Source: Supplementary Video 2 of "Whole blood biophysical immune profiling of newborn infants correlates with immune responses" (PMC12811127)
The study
The authors built a compact microfluidic system (BLIPI) for a neonatal intensive care unit. About 20 microlitres of EDTA-treated whole blood is loaded onto a disposable silicone polymer chip primed with Pluronic F127 solution. The chip is meant to measure the size and deformability of immune cells in blood from term infants (cord blood) and preterm infants (arterial blood).

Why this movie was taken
It is cited with Video 1 to show the working principle of the chip, in which blood cells flow through an array of specially shaped pillars that acts as an "obstacle course". The view is a single greyscale panel with no fluorescent marker named. The repeated, fixed shapes are the pillars; the blood contains red and white blood cells. Not stated: the donor, how this movie differs from Video 1, flow rate, frame interval and playback speed. No clock or scale bar is visible in the frames supplied.

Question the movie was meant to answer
How do blood cells move through the array and interact with the pillars, and do all cells behave alike?

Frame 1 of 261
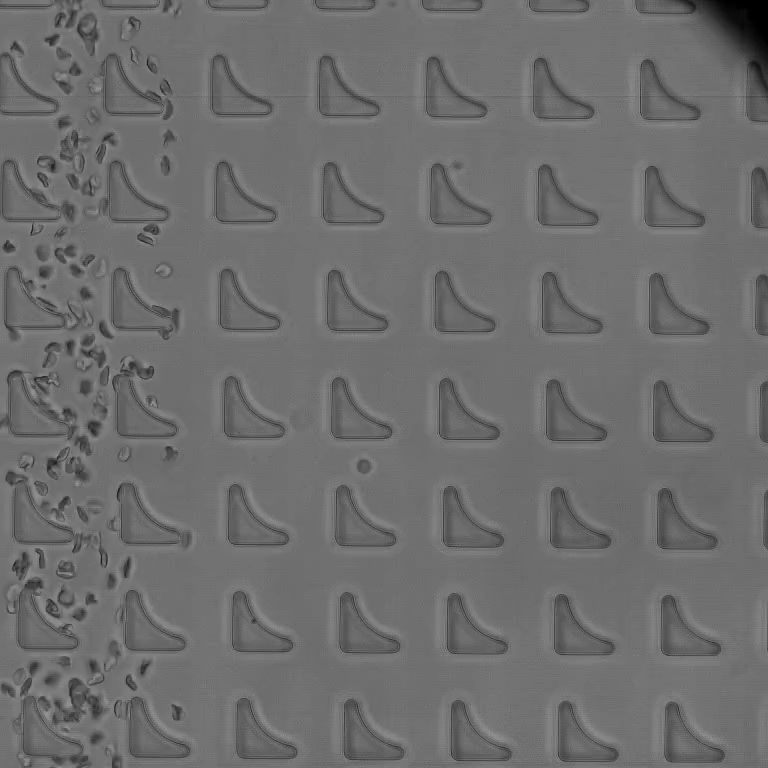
The system is newborn whole blood pushed through a forest of silicone pillars that sorts cells by physical character rather than by a label. Red cells dominate any blood sample. They are nucleus-free, biconcave discs, thin and very pliable, so they can tumble, fold and present a narrow profile to a gap. White cells are far rarer, nucleated, rounder and generally stiffer. The slightly tilted rows suggest deterministic lateral displacement: in such arrays, cells with a small effective size weave between pillars along the average flow, while larger or stiffer ones are bumped sideways at each row along the tilt. EDTA prevents clotting by chelating calcium, and Pluronic limits sticking, so sideways position should mainly report effective size and deformability.

At this moment the cells, probably mostly red cells, occupy a dense stream along the two leftmost pillar columns, with a fairly sharp border and nearly cell-free fluid beyond. Their varied outlines, including thin slivers, bent forms and broader discs, fit pliable discs seen at different orientations, and several lie against pillar tips and concave faces. A lone round, dark body sits well outside the stream; it could be a displaced white cell or merely debris. One frame cannot show flow direction, or whether contacting cells are passing or stuck.

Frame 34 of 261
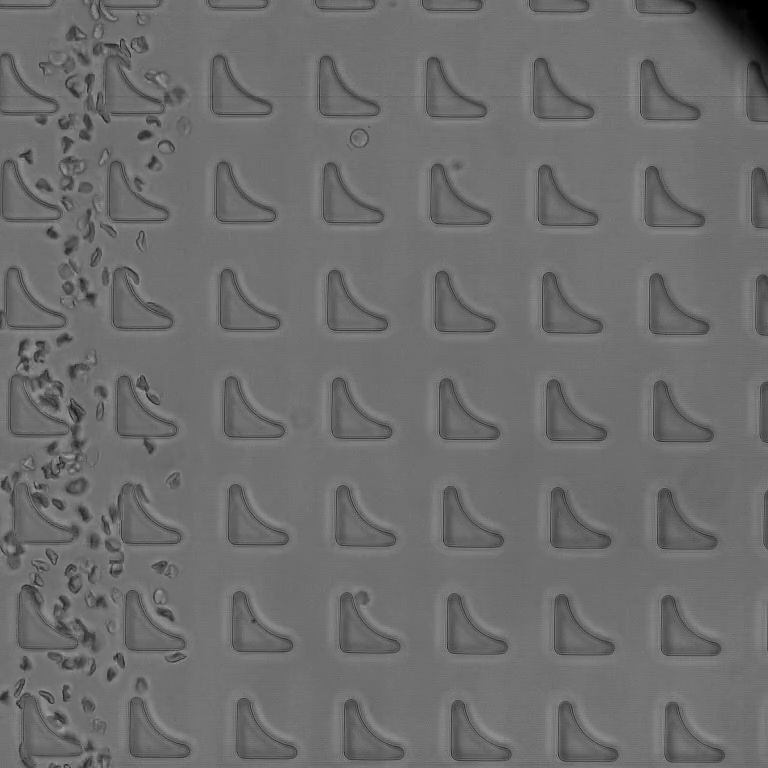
Two sparse round cells, probably leukocytes, are being bumped along the pillars, while the dense, probably red-cell stream runs nearly straight past its columns. The round body seen earlier meets a pillar's upper tip, slides down the concave face, rounds the toe, swings back beneath it and reaches the next tip. A paler round cell takes nearly the same path farther up that column, which gives the flow direction and makes debris less likely for the first. The first is darker and only about 70% as wide as the paler one, so it could be a small lymphocyte or even a rounded, nucleated red cell. Each returns to its own column and follows its slight tilt, as expected of displacement-mode cells whose effective size keeps them out of the fluid layer that slips between columns.

Both travel slowly along the face and faster around the toe, probably because flow is slow near the wall and quicker in the constriction. Neither visibly loses its roundness.

Red cells in the core pass a pillar about every seven frames, but those on the second column's walls are slower. One caps a tip for about nine frames, then slips onto the straight inner side; another flattens along a concave face for about ten frames before curling round the toe, its second toe in a row. This draping shows how pliable they are.

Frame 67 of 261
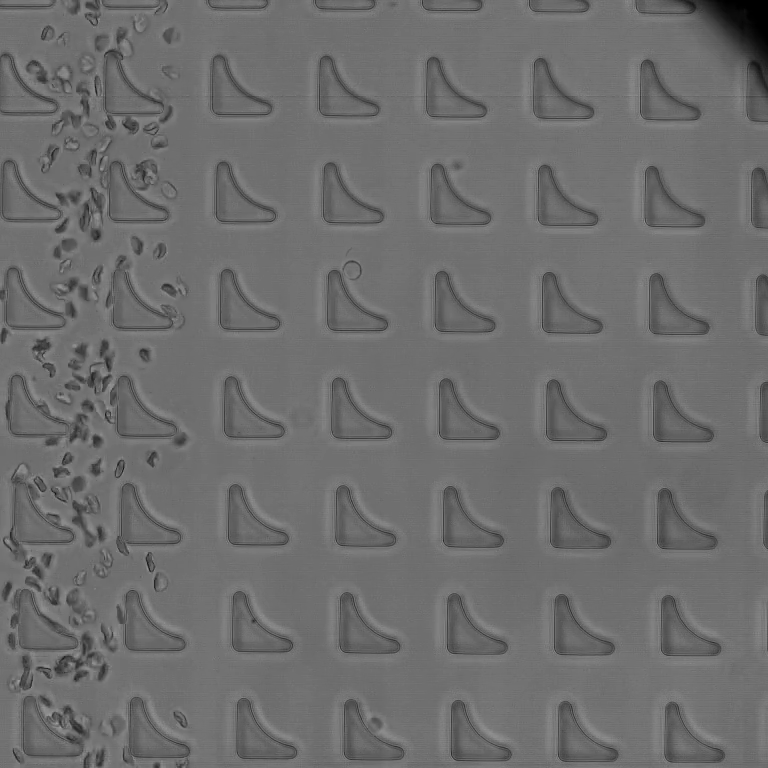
The two round cells, probably leukocytes, repeat the same bump cycle at their next pillar, so their displacement is a sustained transport mode and not a chance collision. The paler cell approaches a tip, follows the concave face, rounds the toe and swings back to the next tip in the same column. The darker one does likewise one pillar at a time farther downstream. Each takes about 26 to 27 frames per pillar although the darker cell is visibly smaller, so diameter alone does not set the pace. Neither sticks or visibly flattens; the forces here seem too gentle to deform them obviously.

The probable red cells behave differently. Their dense core lies between the first two columns upstream but overlaps the first column farther downstream. It runs nearly straight while the pillars tilt away, as expected if pliable discs slip through the gaps with the average flow. One elongated disc shows this route, sliding down the straight inner sides of three successive second-column pillars. A dark angular neighbour shows the other: it swings onto the next concave face, rounds that toe and drifts back to the following tip. The red cells at this edge therefore already use both routes.

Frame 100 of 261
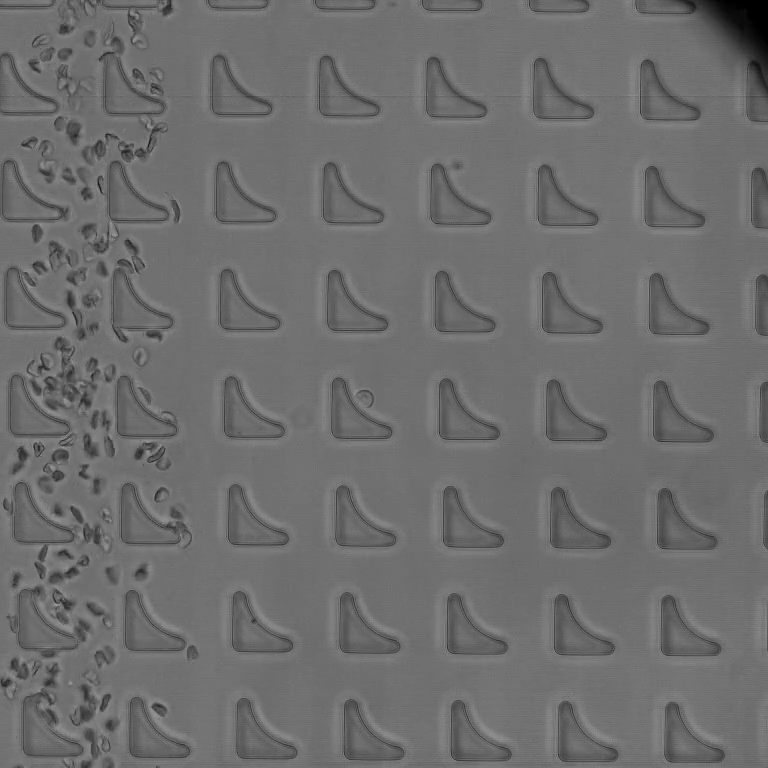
The paler probable leukocyte completes another bump cycle, in step with its earlier ones. It slides down the concave face, rounds the toe, swings back beneath it to the next tip in the same column, and is now on that pillar's concave face, about 26 frames per pillar. It moves fastest around the toe and stays round. The smaller, darker one rounds its last toe near frame 76 and leaves the field downstream at once. No new round cell enters the clear region, consistent with leukocytes being rare in blood.

The probable red cells are not uniform either. Most stay in the core between the first two columns or drift across the first, but a sparse fringe still rides the second column's concave faces and toes. Some of it keeps to the tilt: a pale disc rounds two successive toes about 20 frames apart, and a small irregular cell rounds three at about seven frames each, so red cells can be bumped repeatedly. Others leave it: a disc caps a tip for about three frames, then slides onto the straight inner side. The fringe therefore thins downstream, from about a third of the cell signal beside the upstream pillars to about a tenth near the last.

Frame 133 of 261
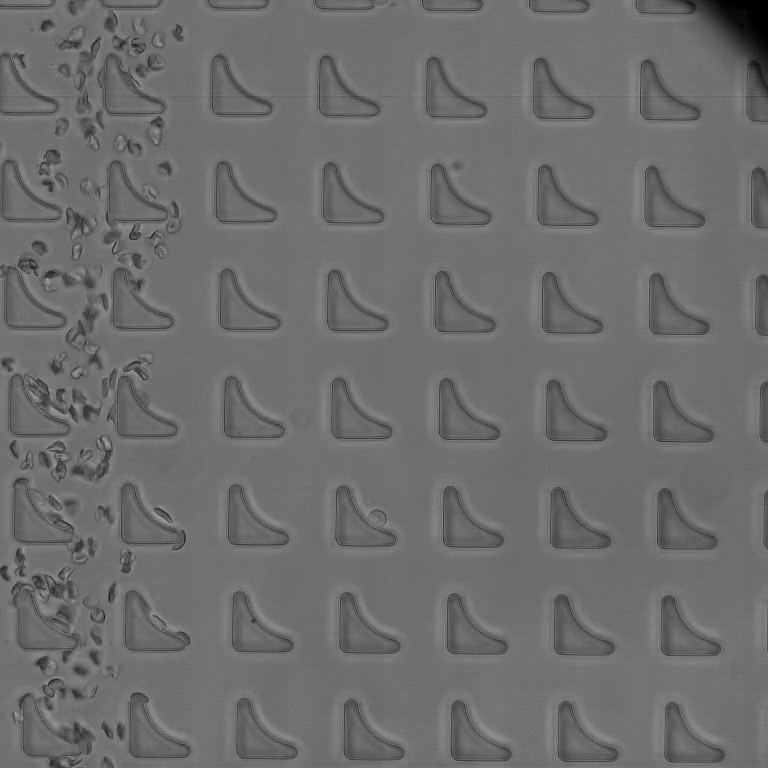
The contrast between roundness and pliability is now clearest at the pillar walls. The paler probable leukocyte bumps on to the next pillar in its column, rounding the toe quickly, swinging back under it, then creeping along the next concave face, still round. It takes about 28 frames to reach the equivalent spot, close to its earlier pace.

Along the second column, probable red cells instead flatten against the concave faces and slide slowly toward the toes. On the two pillars upstream of the lowest, leading cells spend about 20 frames draped on the face, then reach the toe and curl around it as crescents. Another disc, which rounded a toe near frame 118, now caps the lowest pillar's tip. None of these contacts is clearly permanent adhesion.

A compact dark cell that keeps off the wall behaves differently: it rounds two successive toes 15 frames apart without flattening. In simulations of inverse-L pillars, stiff red cells are likewise bumped repeatedly, whereas soft ones bend at the protrusions and slip through (PMC12113680). Stiffness may separate these cells too, though distance from the wall differs as well.

A possible new round cell is just entering upstream, in the leukocyte's column.

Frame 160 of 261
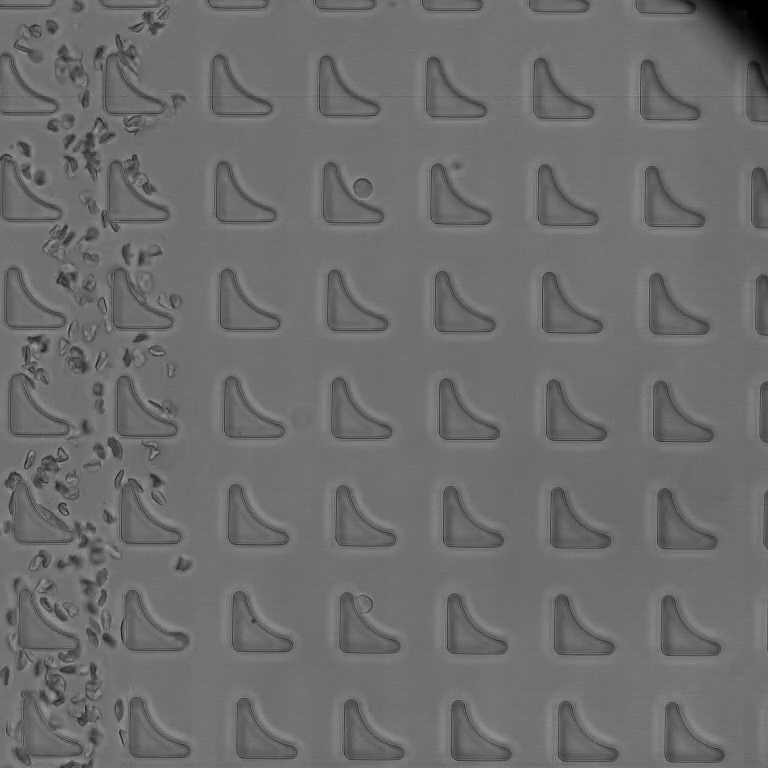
A second probable leukocyte is now bumping down the same column, and the two round cells are no longer moving at one pace. The newcomer, confirmed as the cell glimpsed entering upstream, skims the first pillar's concave face, rounds its toe, swings back and is already on the next face. It takes about 15 to 16 frames per pillar. The paler cell needs these 27 frames just to round its toe and creep onto the next pillar's upper face, not quite a full cycle. Both stay round and are about equal in diameter, so visible size alone does not set speed. The paler cell hugs the wall, while the newcomer rides slightly off it, probably in faster fluid; channel depth or weak wall friction could also contribute.

The draped probable red cells now change lanes. Two discs wrap the same toe, swing beneath it and drift together to the next tip: one passes directly onto the straight inner side, and the other caps the tip for about five frames before sliding the same way. The crescent from the pillar below does likewise at the lowest pillar, and the disc already capping that tip slides onto its inner side. All four had folded around a toe or tip, and all slipped through, which fits pliable cells staying in the layer of fluid next to the wall.

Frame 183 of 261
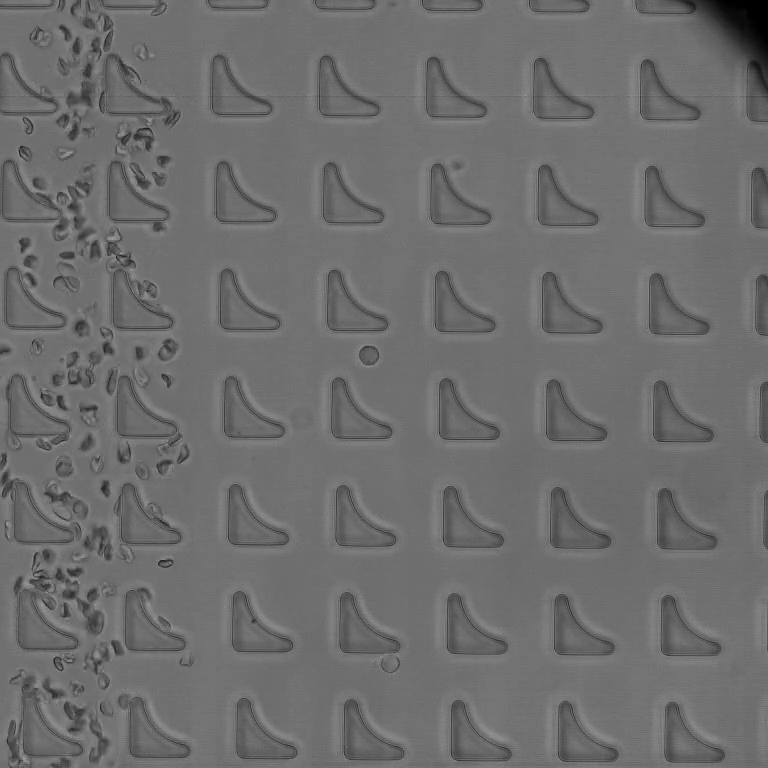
The newcomer, a probable leukocyte, keeps its pace while the paler one falls further behind. The newcomer goes from a pillar tip, down the concave face and to the toe in about 8 frames, then swings back beneath the toe; toe to toe takes 15 to 16 frames. The paler cell creeps along one concave face for about 19 frames, then rounds the toe and starts back within roughly 4. Most of its added time is spent against the wall, where drag or weak, reversible friction could act, but a slower layer nearer floor or ceiling would lengthen the slow stretches most as well. Both cells keep to their column and stay visibly round.

Probable red cells take both routes on the second column. A dark, compact cell rounds two successive toes about nine frames apart, and a pale irregular one rounds two about ten frames apart, so bumping is repeated. A flatter disc that capped a toe at the start is slower: it creeps beneath the pillar for about 14 frames, drifts to the next tip and is now on its straight inner side, so it bumped once and then slipped. Another disc comes down an inner side, curls round the lower corner and goes on to the next pillar's inner side. None adheres lastingly.

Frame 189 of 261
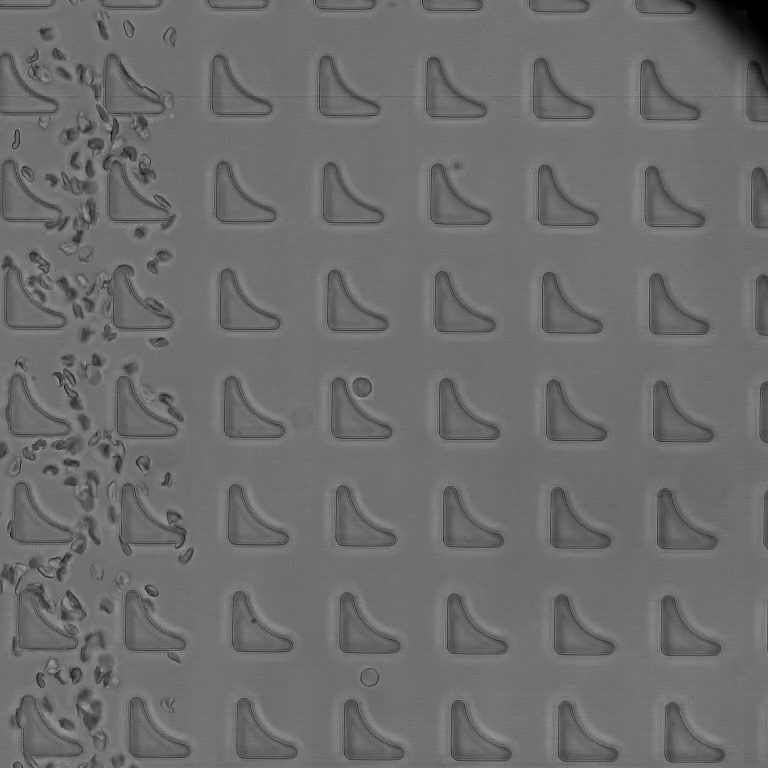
Some probable red cells are bumped on again at the next pillar. Two individual cells can be followed from beneath second-column toes, near the downstream end, to the concave side of the next pillar in the same column. They swing back much as the leukocytes do but do not cross into the next gap; for the paler one this continues the repeated bumping seen just before. Another disc slides flattened along a concave face, wraps the toe and comes free beneath it within six frames, so it deforms without sticking and flattening on the face does not prevent a bump. One pillar upstream, an elongated cell slides down the straight inner side to the corner. Near the downstream end, the flat disc that had just reached an inner side slides down it to the corner, completing its slip.

Both probable leukocytes stay round and keep to their column. The newcomer finishes its swing and meets the next pillar near its tip, while the paler cell is still drifting back beneath its toe toward the next tip.

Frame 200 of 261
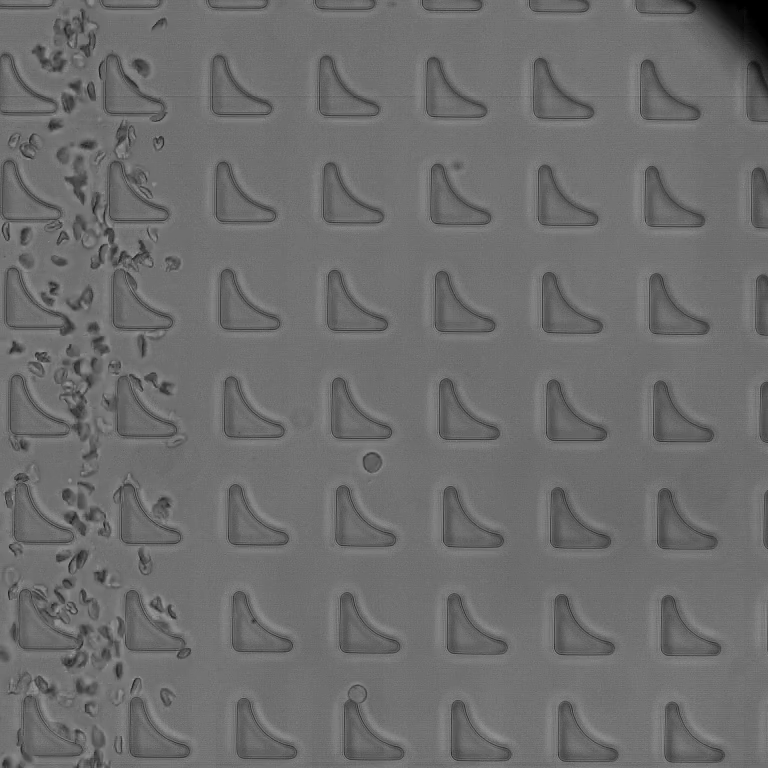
The two probable leukocytes differ in speed away from the concave wall too. The newcomer slides from near the tip down the face, rounds the toe by about seven frames, and is swinging back; toe to toe it has taken about 17 frames, slightly slower than before. The paler cell uses the interval just to finish drifting across open fluid, slowing almost to a halt at the next tip; its swing from toe to tip took about 12 frames instead of its usual 8. Its delay is therefore not only wall drag or friction: it probably rides nearer floor or ceiling, or meets the tip almost head-on, where flow divides and stagnates. Both stay round.

Probable red cells can stall at the same kind of place. One capping a second-column tip stays there for several frames, then slips onto the concave face, so it was held temporarily, not glued. On the next pillar, an oval disc close to the wall takes about ten frames to creep to and under the toe. A heart-shaped neighbour farther off the wall passes it, and rounds this toe eight frames after the previous one, so pace varies among red cells too.

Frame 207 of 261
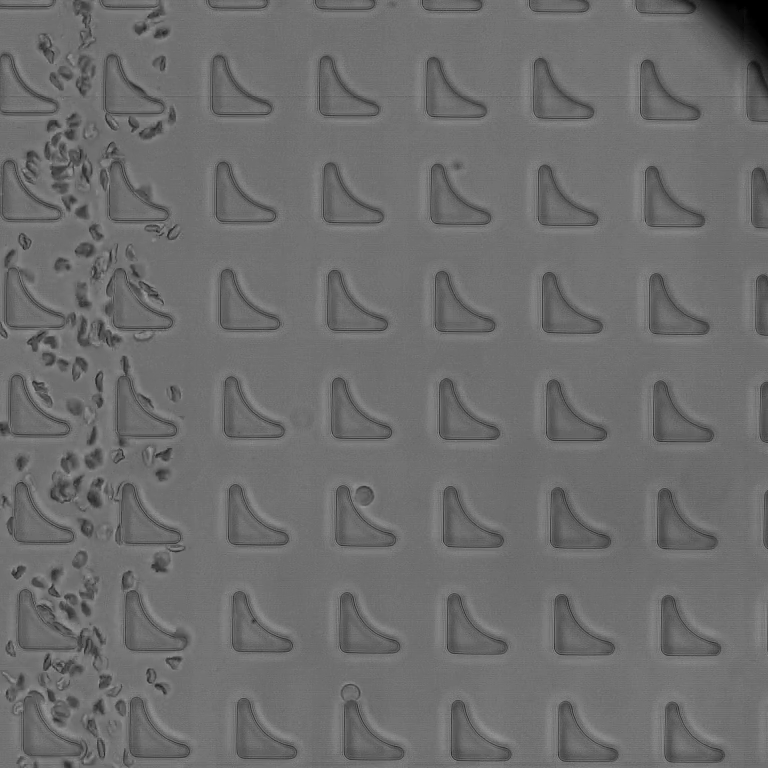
The paler probable leukocyte may be close to the critical size that separates bumping from slipping through. It stays round at the pillar tip for the whole interval, hardly advancing downstream, but shifts sideways from the concave side to sit almost squarely on top, where flow divides. This supports a near-head-on approach as the cause of its latest delay. It could still go either way; it has not changed lanes. The newcomer passes the same decision point with little delay: it swings back beneath one toe, clears the next tip on the concave side and starts down the face, still bumping.

Probable red cells use both routes. A clump on a second-column face slides to the toe in about three frames; one cell drops free beneath while another wraps the toe as a crescent, then peels away. A slim cell appears to creep down that pillar's straight inner side instead. Another drifts beneath the toe to meet the next tip, delivered to its own dividing point.

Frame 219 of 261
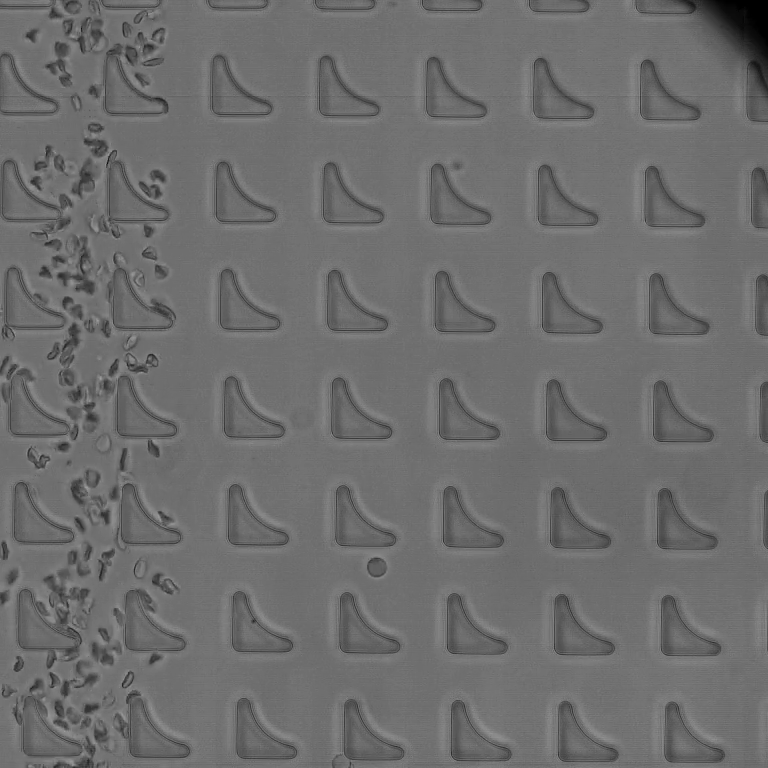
The paler probable leukocyte has now changed lanes, settling the choice it faced at the pillar tip. It moves off the top onto the straight inner side within about four frames, travels down beside that wall still visibly round, and reaches the lower corner as it leaves the field. This is slipping instead of bumping, so its six earlier bumps in a row did not commit it to that mode. In other displacement arrays, cells near the critical size show such mixed paths (PMC12113680). It did not visibly squeeze, so a small sideways offset at the dividing flow probably tipped it across; depth in the channel could contribute.

The newcomer, similar in apparent diameter, bumps again: it slides down the concave face, rounds the toe about 19 frames after the last one, and swings back in open fluid toward the next tip.

On the second column, probable red cells flatten along faces, wrap toes as crescents and come free underneath within a few frames, again deforming without lasting adhesion. Others reach a tip and cross it as the leukocyte does: a disc straddles the lowest tip for about four frames, then slides down its straight inner side.

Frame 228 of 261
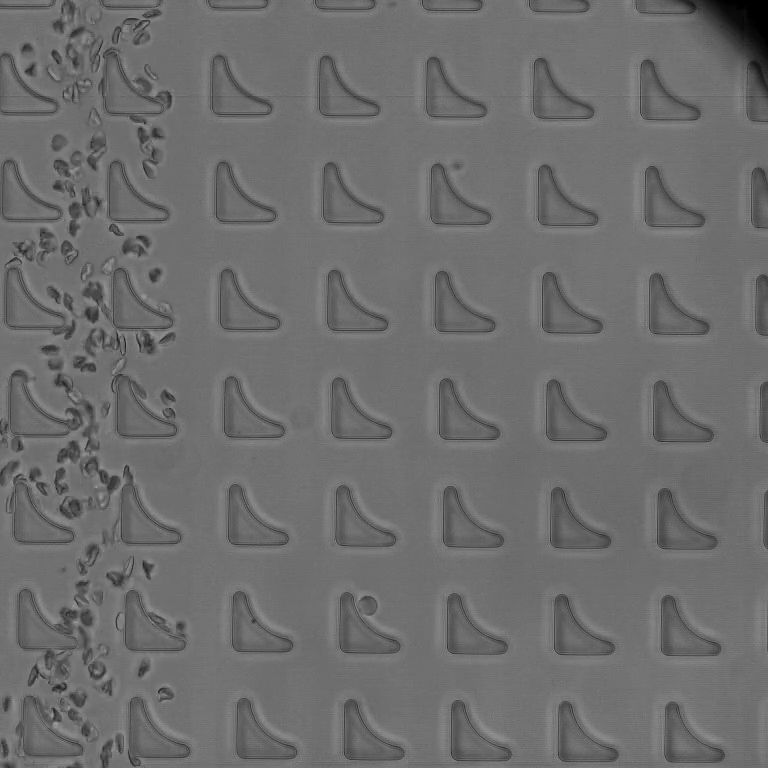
The newcomer, a probable leukocyte, stays in bump mode at the decision point where the paler one crossed over. It swings back beneath the toe, clears the next tip on the concave side and starts down that face, still round. It covers noticeably less distance here than when rounding a toe, as expected while approaching dividing flow. The paler cell has left the field, so its new path cannot be followed.

Among the probable red cells, three neighbours share one second-column concave face at very different paces. A disc draped near the tip flattens against the upper face and creeps; of two others off the wall, one runs ahead to the toe in about four frames and the darker one reaches it in about nine, overtaking the draped disc. Distance from the wall, or depth, probably sets this difference. Upstream, a cell wraps the toe near frame 221, comes free and is still drifting beneath it toward the next tip, so its route is not yet decided. Others are decided at the tip: a pale disc resting on one is carried onto the straight inner side within about two frames, and a flattened disc capping the tip below takes the same route down to the corner.

